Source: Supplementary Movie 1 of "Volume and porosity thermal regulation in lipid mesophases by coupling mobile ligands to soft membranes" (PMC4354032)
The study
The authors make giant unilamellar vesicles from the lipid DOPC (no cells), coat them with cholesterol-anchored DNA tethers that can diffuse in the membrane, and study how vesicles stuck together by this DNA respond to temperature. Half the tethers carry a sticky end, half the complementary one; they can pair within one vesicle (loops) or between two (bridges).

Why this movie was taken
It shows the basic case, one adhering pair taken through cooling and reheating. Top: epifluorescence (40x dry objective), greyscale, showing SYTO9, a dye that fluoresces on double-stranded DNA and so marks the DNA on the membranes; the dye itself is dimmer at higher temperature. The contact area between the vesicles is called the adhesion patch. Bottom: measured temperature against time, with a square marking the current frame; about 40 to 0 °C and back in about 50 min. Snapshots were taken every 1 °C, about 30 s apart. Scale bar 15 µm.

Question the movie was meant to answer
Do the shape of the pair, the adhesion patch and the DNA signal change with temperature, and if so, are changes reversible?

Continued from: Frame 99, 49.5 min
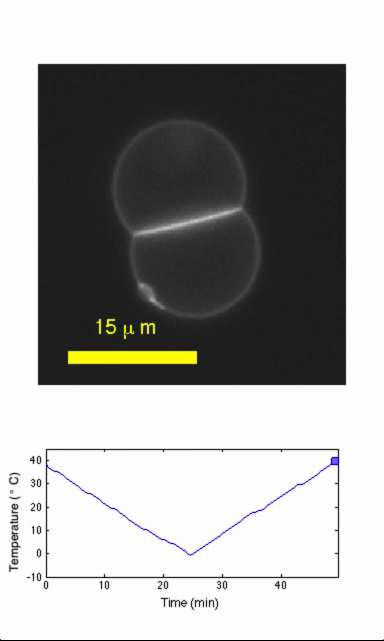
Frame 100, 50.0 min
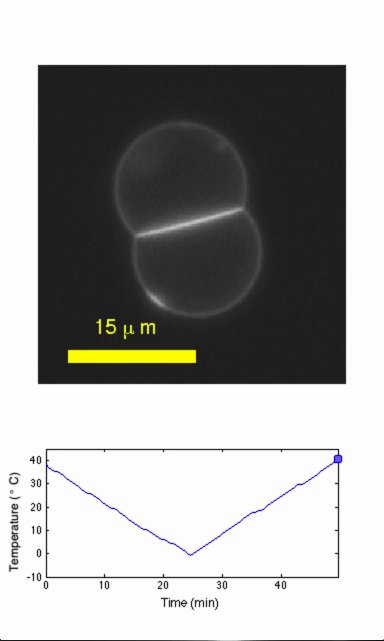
The pair ends the ramp slightly above 40 °C, still firmly adhered, with no resolved change in contact over the last 30 s. The patch remains nearly straight and sharp-cornered, about 12.5 µm wide, and SYTO9 stays concentrated in it. The shape change over the cycle was therefore reversible. Bilayer expansion and contraction best explain its direction, although bridges must hold the patch open against membrane tension. SYTO9 also stains the tether stems, so it shows where the tethers are rather than what fraction are paired; partial melting, or exchange between loops and bridges, cannot be excluded.

On the lower vesicle, the object's inward bulge disappears, leaving a bright segment about 3 µm long on a smooth, slightly flattened rim. A small bridged vesicle turning or sliding partly out of focus would do this, as would a fold relaxing. On the upper vesicle, the far-pole haze has probably moved about 5 µm toward one flank, and a small spot appears near the other, so the membranes remain fluid.

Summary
Two fluid DOPC vesicles are held together by DNA bridges, which gather in the contact and spread it until the membranes run short of spare area. At 0 min (about 38 °C) both are truncated spheres sharing a nearly straight patch about 12.2 µm wide. During cooling the bilayers probably contract around nearly constant volume, so membrane is pulled out of the contact. The patch narrows from the first minutes, to about 11.4 µm at 4.0 min, 9.3 µm at 10.6 min, 6.8 µm at 15.7 min and 4.7 µm at 22.7 min, reaching about 4 µm or slightly less just below 0 °C (about 25 min). The vesicles are then almost full spheres, yet stay attached. Contact regrows within the first degree of warming: about 9.7 µm at 33.8 min, 11.2 µm at 41.4 min and 12.5 µm at 50.0 min. SYTO9 stays concentrated in the patch throughout. The direction is opposite to what stronger base pairing alone would give, so membrane area, not pairing strength, probably sets contact size.

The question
The movie answers the question clearly for shape and patch, partly for DNA. Cooling shrinks the patch and rounds the vesicles, and warming reverses this (compare 0.0, 22.7 and 50.0 min). At matched temperature near 38 °C the start and end widths agree. At about 15–19 °C the patch was 1.5–2 µm wider during warming, but this hysteresis closed by about 31 °C. The patch's share of the pair's SYTO9 falls from about 18 to 11% in the cold and recovers, while its area changes about tenfold. Bridges are therefore probably crowded several-fold, with some tethers leaving and returning. Dye dimming, changing display contrast and stained tether stems prevent measuring bridge numbers, loops or melting. One pair cannot show generality, but the vesicle network in Supplementary Movie 2 also loses and regains its contacts, and the non-complementary control in Supplementary Movie 3 forms no bright patch.

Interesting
1. The shapes imply roughly 4–5% area loss over nearly 40 °C, whereas free DOPC contraction, at about 0.3% per degree, predicts over 10%. Adhesion may stretch the membranes, but perhaps not enough; hidden membrane could contribute. The hysteresis is probably volumetric: at the same temperature visible area matches, while enclosed volume is about 1% smaller on warming, near fitting error. The mismatch is moderately certain, its cause is not. Three-dimensional imaging of single and adhering vesicles, with a tension probe, would test it.

2. The patch bows into the lower vesicle when cold, most deeply near 12 °C (15.7 min), and is almost flat when warm (0.0, 41.4 min). The upper vesicle becomes practically a full sphere by then, while the lower keeps about 1% spare area, so the upper probably reaches higher pressure. The bowing is clear; the pressure difference is likely. Micropipette measurements, or pairs with chosen spare areas, would test whether the tauter vesicle always dents its partner.

3. Small DNA-rich objects roam both free membranes without visibly joining the patch (4.0, 41.4, 50.0 min). They probably are small vesicles held by their own bridges; folds are possible. Mobility is fairly sure, identity is not. Separate lipid dyes, fast confocal imaging and non-complementary controls would help.

